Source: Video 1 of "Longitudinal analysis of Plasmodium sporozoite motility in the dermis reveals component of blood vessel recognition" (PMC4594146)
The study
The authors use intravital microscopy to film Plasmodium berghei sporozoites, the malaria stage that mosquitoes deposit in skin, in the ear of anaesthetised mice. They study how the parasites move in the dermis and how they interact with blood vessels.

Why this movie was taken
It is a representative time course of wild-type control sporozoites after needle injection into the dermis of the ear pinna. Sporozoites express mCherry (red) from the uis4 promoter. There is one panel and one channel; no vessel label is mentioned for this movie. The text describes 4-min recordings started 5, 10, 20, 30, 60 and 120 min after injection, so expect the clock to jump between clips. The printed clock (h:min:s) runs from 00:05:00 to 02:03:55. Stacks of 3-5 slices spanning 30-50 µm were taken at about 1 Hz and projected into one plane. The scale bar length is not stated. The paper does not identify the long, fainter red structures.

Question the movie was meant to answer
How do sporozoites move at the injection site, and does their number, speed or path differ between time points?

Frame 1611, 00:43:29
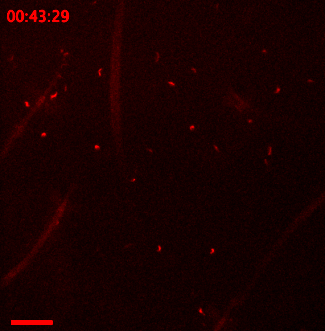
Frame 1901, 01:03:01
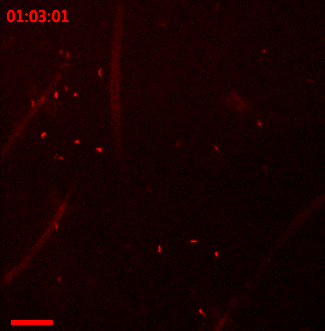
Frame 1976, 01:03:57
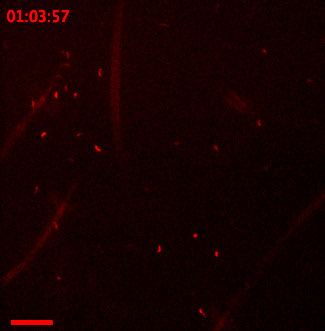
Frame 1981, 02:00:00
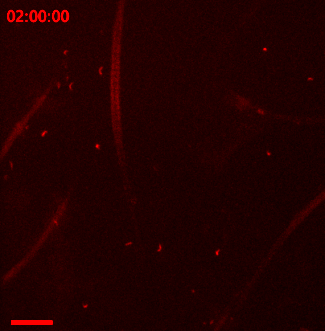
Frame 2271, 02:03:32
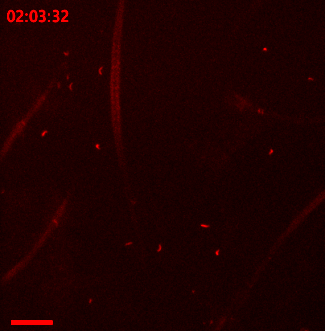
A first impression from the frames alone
A long-lived circler repeatedly shows the same two views, as if its orbit is seen edge-on. At 21-34 min this cell's crescent faces many directions. In most sampled frames from 40 min to two hours it is either a compact dot or a short rod lying along nearly the same diagonal; the last pose is closer to crosswise. That fits circling in a plane steep to the image, for example around a slender in-plane object such as a capillary, nerve or fibre. Sporozoites are known to circle and to encircle vessels. The object here is a guess, since nothing is labelled. It remains active after two hours while most neighbours are still.

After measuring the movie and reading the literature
One parasite circles a tilted ring, slowing down
One malaria parasite in mouse skin, probably the same cell in three clips between 40 minutes and two hours after injection, appears to circle on one steeply tilted, cell-sized ring in one direction while each turn comes to take about twice as long; whether it circles around anything is untested.

What could not be tested comes first. The movie has no depth stack and no vessel, nerve or collagen label, so a core inside the orbit cannot be checked. The one substitute, finding steady tilted orbits in the vessel-labelled movies, failed: both candidates viewed were not steady orbits.

The behaviour itself is real, in one cell and in three of three clips from 40 min to two hours. In consecutive frames the crescent lies along one side of a narrow oval, becomes a dot at the end, then returns bowed the opposite way. Its centre traces the same ellipse each time: axis ratio 2.7-2.9, long axis 140-141 degrees, 93-100% of steps in one sense. Apparent length peaks twice per turn (R2 0.94-0.95). Rocking does not explain this; a circle tilted about 70 degrees does. The orbit is thus steep rather than exactly edge-on, and the first reader's 'two views' are phases of one cycle. At 20-34 min the track showed no such axis.

Turns lengthen between clips, from about 15 to 18 to 30 s, while plane and sense hardly change. Several measurements limit this. The cycle is irregular (phase residuals 0.9-1.3 rad), and within two of the three clips the cell speeds up slightly. Identity across the unfilmed gaps is inferred, and before 40 min it is weaker because of a 9-px jump. At two hours most neighbours barely move, but at least one wanders and two others turn slowly.

The proposed core is not shown. No line is visible along the orbit's normal. The lower-left hair points roughly through the centre, but I noticed this afterwards and the hair stops short. Chance alone would make one random circle in three this steep. Another steep cell in the movie has a different axis, so no shared plane is claimed. One further cell, in one of four other movies, keeps a tilted orbit for most of 4 min.

The nearest known work is the source paper. It reports that circling in the same circle comes to dominate among moving cells by two hours, that cells slow, and that many circle vessels, using flat projections. Spirals in gels and circling round pillars and vessels are also known. What is left is a single-cell record: one tilted ring, found again over 84 minutes, with slower turns. It is a small extension from one cell, and its cause is unknown.

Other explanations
1. Encircling a slender object (capillary, nerve, fibre): about 30%, untested. For: the paper sees circling around CD31 vessels; the orbit normal (about 51 deg) lies within about 8 deg of the lower-left hair axis (56-59 deg), whose line passes 0.3-3.2 px from the orbit centre. Against: that alignment is post hoc and the visible hair ends short of the orbit; no linear signal along the normal at r = 9-17 px, where the same profile does rise towards the central hair. An unlabelled capillary would be invisible. 
2. Plane held by matrix, a pocket or the cell's own adhesion without a core: about 60%; equally untested. 
3. In-plane rocking or shuttling: about 3%. One sense in 93-100% of steps and two length maxima per turn speak against it. 
4. Flat elongated track in the image plane: about 5%. It would need a hairpin far tighter than the cell at each end and does not explain the shortening there. 
5. Drift, splice, duplicate frames or aliasing: about 2%. No duplicates, small drift; at 120 min there are about 9-10 samples per turn with the same sense, which argues against aliasing at 40 min.

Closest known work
Nearest: PMC4594146 (source; passages and figures opened). Same: circling in the same circle, dominant among moving cells at 120 min; slowing; circling around vessels. Differs: population values in 2D. Left as new: one cell's tilted orbit whose plane and sense recur over 84 min while its turn time doubles. 
PMC3116815 (passages opened): circling in ear skin, near-perfect circles in 2D, spirals in 3D gels, circling around 10 um pillars. No fixed tilted orbit over an hour in the passages read. 
PMC10205706 (passages opened): subdiffusive circular motion around vessels, hotspots of intravasation. No orbit tilt or 2 h single-cell record in the passages read. 
PMC8033522 (passages opened): mostly helical paths in 3D hydrogels, some running out of the image plane. Helices advance; this orbit stays in place. 
PMC8033530 (passages opened): three Plasmodium species circle around skin vessels. No orbit geometry in the passages read. 
The search for sporozoite chirality in 3D found no openly available paper closer than these; work outside that collection was not searched.

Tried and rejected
- Back-and-forth rocking: disfavoured by one rotation sense and two length maxima per turn. 
- Hair or linear core at the orbit: no local line found; alignment with the lower-left hair is post hoc, kept only as a lead. 
- A shared preferred plane for circlers: not supported. Of 10 track entries passing the circler filter in this movie, 3 are the target; another steep cell at 10 min, (148,91), ratio 2.67, has its long axis at 33 deg, and (69,219) is near face-on, ratio 1.4. Two more with ratio 2.5-2.9 at 40 min have slow cycles of about 71 s and wide intervals, so they are unreliable. 
- Vessel at tilted orbits in CD31 movies: the two candidates viewed were not sustained orbits, so this vessel test was uninformative, neither for nor against. 
- Steady slowing within a clip: not found. 
- Micrometre speeds: not relied on, because the scale bar length is unstated and the frame may be cropped.

